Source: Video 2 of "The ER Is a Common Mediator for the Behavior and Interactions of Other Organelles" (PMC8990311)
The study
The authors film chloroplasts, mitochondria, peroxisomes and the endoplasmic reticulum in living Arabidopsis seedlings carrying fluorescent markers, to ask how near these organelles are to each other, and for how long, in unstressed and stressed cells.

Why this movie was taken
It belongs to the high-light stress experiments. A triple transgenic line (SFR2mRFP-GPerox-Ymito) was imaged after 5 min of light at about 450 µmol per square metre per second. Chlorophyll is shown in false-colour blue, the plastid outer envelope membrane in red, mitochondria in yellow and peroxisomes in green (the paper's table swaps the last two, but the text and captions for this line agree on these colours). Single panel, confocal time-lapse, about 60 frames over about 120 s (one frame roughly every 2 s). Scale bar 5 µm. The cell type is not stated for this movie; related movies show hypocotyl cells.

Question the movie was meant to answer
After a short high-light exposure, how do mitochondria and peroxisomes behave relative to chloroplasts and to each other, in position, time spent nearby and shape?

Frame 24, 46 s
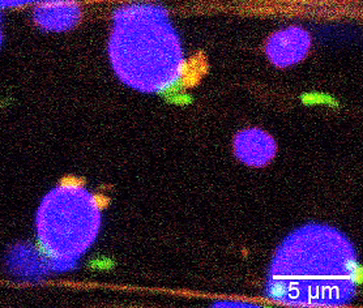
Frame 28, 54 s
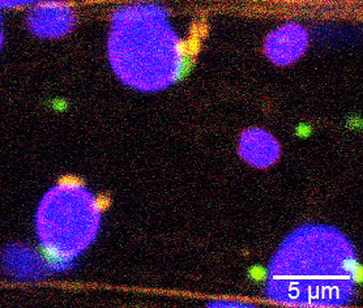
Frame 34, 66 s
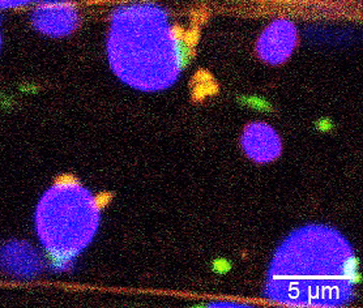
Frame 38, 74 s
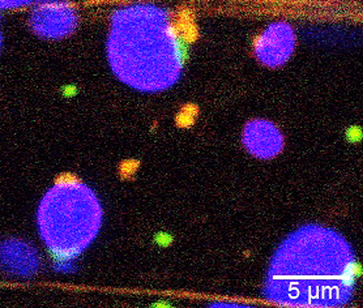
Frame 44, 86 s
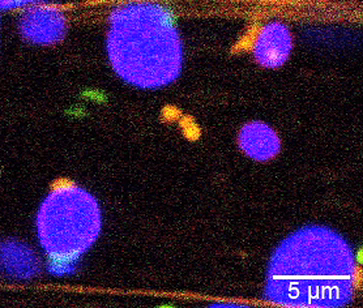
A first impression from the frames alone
A resident mitochondrion changes from a knob with a thin thread into a flat cap spread on the envelope, and stays flat. Seen: to about 36 s the mitochondrion is a rounded knob carrying a thin outward extension. At 40 s it is broader, with a peroxisome beside it. By 44–48 s it is a low, wide cap with the extension bent aside or gone, and it keeps this form to 120 s. Inference: losing an outward pull, or gaining adhesive area, would let it spread. The flattened state coincides with a hold to the end of the movie, whereas its neighbour on the flank stayed knob-like, stretched outward and was released by about 70 s. Shape may therefore report attachment strength better than distance does. The notes follow the thread but not the lasting change of shape.

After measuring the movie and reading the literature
A chloroplast-bound mitochondrion flattens as its thread disappears
One mitochondrion sitting on a chloroplast changed from a knob to a low cap as a thin thread on it disappeared, and stayed low for over a minute, but other flattened mitochondria soon left, so flatness is not shown to mean a stronger grip.

What cannot be settled comes first. This is one mitochondrion and one change, in one optical plane, with no ER label and no force measurement. Cause is inferred from timing.

Plant mitochondria often pause on chloroplasts. Here one sits at the upper pole of a chloroplast throughout the movie. The first reader saw it turn from a knob with a thread into a flat cap and suggested that shape reveals how firmly it is held.

The shape change is real. Width rises from 0.98 to 1.35 µm and height falls from 0.85 to 0.50 µm; the step is in place by 44 s and lasts to the end, 76 s later. Signal, saturation and chloroplast radius are steady across the step, which argues against defocus or bleaching; the signal is lower around 76-82 s and after 112 s. A turn of a flattened body is not excluded.

The timing suggests relaxation after a pull. The base is narrowest while the thread is out, and the thread bends and vanishes at 38-46 s as the body flattens. Some measurements disagree. In the first 6 s there is little thread, yet the body is tall; slight broadening comes before thread loss; and a peroxisome crosses at that moment. The thread has the colour of a mitochondrion and not of the envelope, but wall signal has the same colour, and the strand later lies beside the neighbour.

The link to attachment strength is not supported. Of four flattened bodies with a known fate, one stayed and three left: the flank neighbour and two in Supplementary Movie 6. The polar mitochondrion was also resident as a knob for about 38 s. On the other side, the neighbour was never as flat as the cap, and the tracked Movie 6 mitochondrion lost flatness before it left, so a graded relation remains possible. Testing it needs contact width, distance and dwell over many organelles. The other opened movies were not a fair test, their mitochondria being too small or unscored.

The paper shows this very mitochondrion in Figure 2A, with arrowheads on the matrixule and later panels without it; its text reports matrixule extension and continued residence, not the cap. The group had already linked matrixules to stretching by ER and shown peroxisomes extending and retracting threads on chloroplasts; electron microscopy shows light enlarging proximity area. What is new is a single measured case of a known kind of shape change.

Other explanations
(a) In-plane turn of a flattened or rod-shaped body, about 25%. For: one optical plane, conserved signal, and a broad start at frame 1. Against: timing with thread loss; no reversal while it slides about 35 degrees along the rim.
(b) Pressing or reshaping by the ER pocket, tonoplast or a passing peroxisome, about 15%. For: peroxisome crossing at frames 20-21; ER pockets around chloroplast-side mitochondria in the paper. Against: peroxisome contact at frame 43 leaves no lasting change; the ER is unlabelled here.
(c) Gain of adhesion or tethers, about 7%. For: 76 s cap. Against: 3 of 4 flattened bodies left, though the neighbour was less flat.
(d) Defocus, bleaching or saturation, about 3%: signal, radius and saturation are steady across the change.
Separate question, the thread's identity: about 20% that it is another strand or belongs to the flank mitochondrion. At frames 23-28 a faint strand lies between the two and then sits on the neighbour. If so, thread loss may be a handover and not retraction.

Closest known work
Nearest opened: PMC8990311 (source): same event, matrixule and residence; the later flattening is visible but undescribed.
PMC4585081 (opened, passages): plant mitochondria stretched between ER polygons, thin ends read as matrixules, snap-back mentioned in the Figure 3 caption. Same kind of mechanical shape change; no spreading on a chloroplast in those passages.
PMC4740372 (opened, passages): in high light, peroxules extend and retract from peroxisomes that stay on chloroplasts. Differs: peroxisome, no cap measured.
PMC9802074 (opened, passages): 3D electron microscopy; light enlarges proximity area between these organelles. Differs: fixed mesophyll, no single-organelle time course. It cites a femtosecond-laser study of peroxisome shape and interaction that I did not open.
PMC7935954 (opened, passages): mitochondrial wiggling beside chloroplasts, tethers proposed; shape not related to holding in the returned passages.
Left as new: one measured knob-to-cap change timed to thread loss on a chloroplast.

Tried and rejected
Thread as a stromule: rejected on colour. Focus or bleaching as cause: signal and radius steady at the change. 'Neighbour stayed knob-like': corrected, its ratio reached 1.2-1.4 in frames 17-23 and 1.06-1.23 in frames 30-32, though never as flat as the cap. 'Flat means it stays': 3 of 4 left. First blob measure merged a peroxisome at frames 20-21 and 43 and its chloroplast centre jumped at frame 34; replaced by a check. Video 6 upper-left mitochondrion: flat in frames 1-15, then merges with neighbours, fate not counted. Not run for lack of calls: systematic scoring of Videos 1, 3 and 8, and within-period correlation of thread and shape.

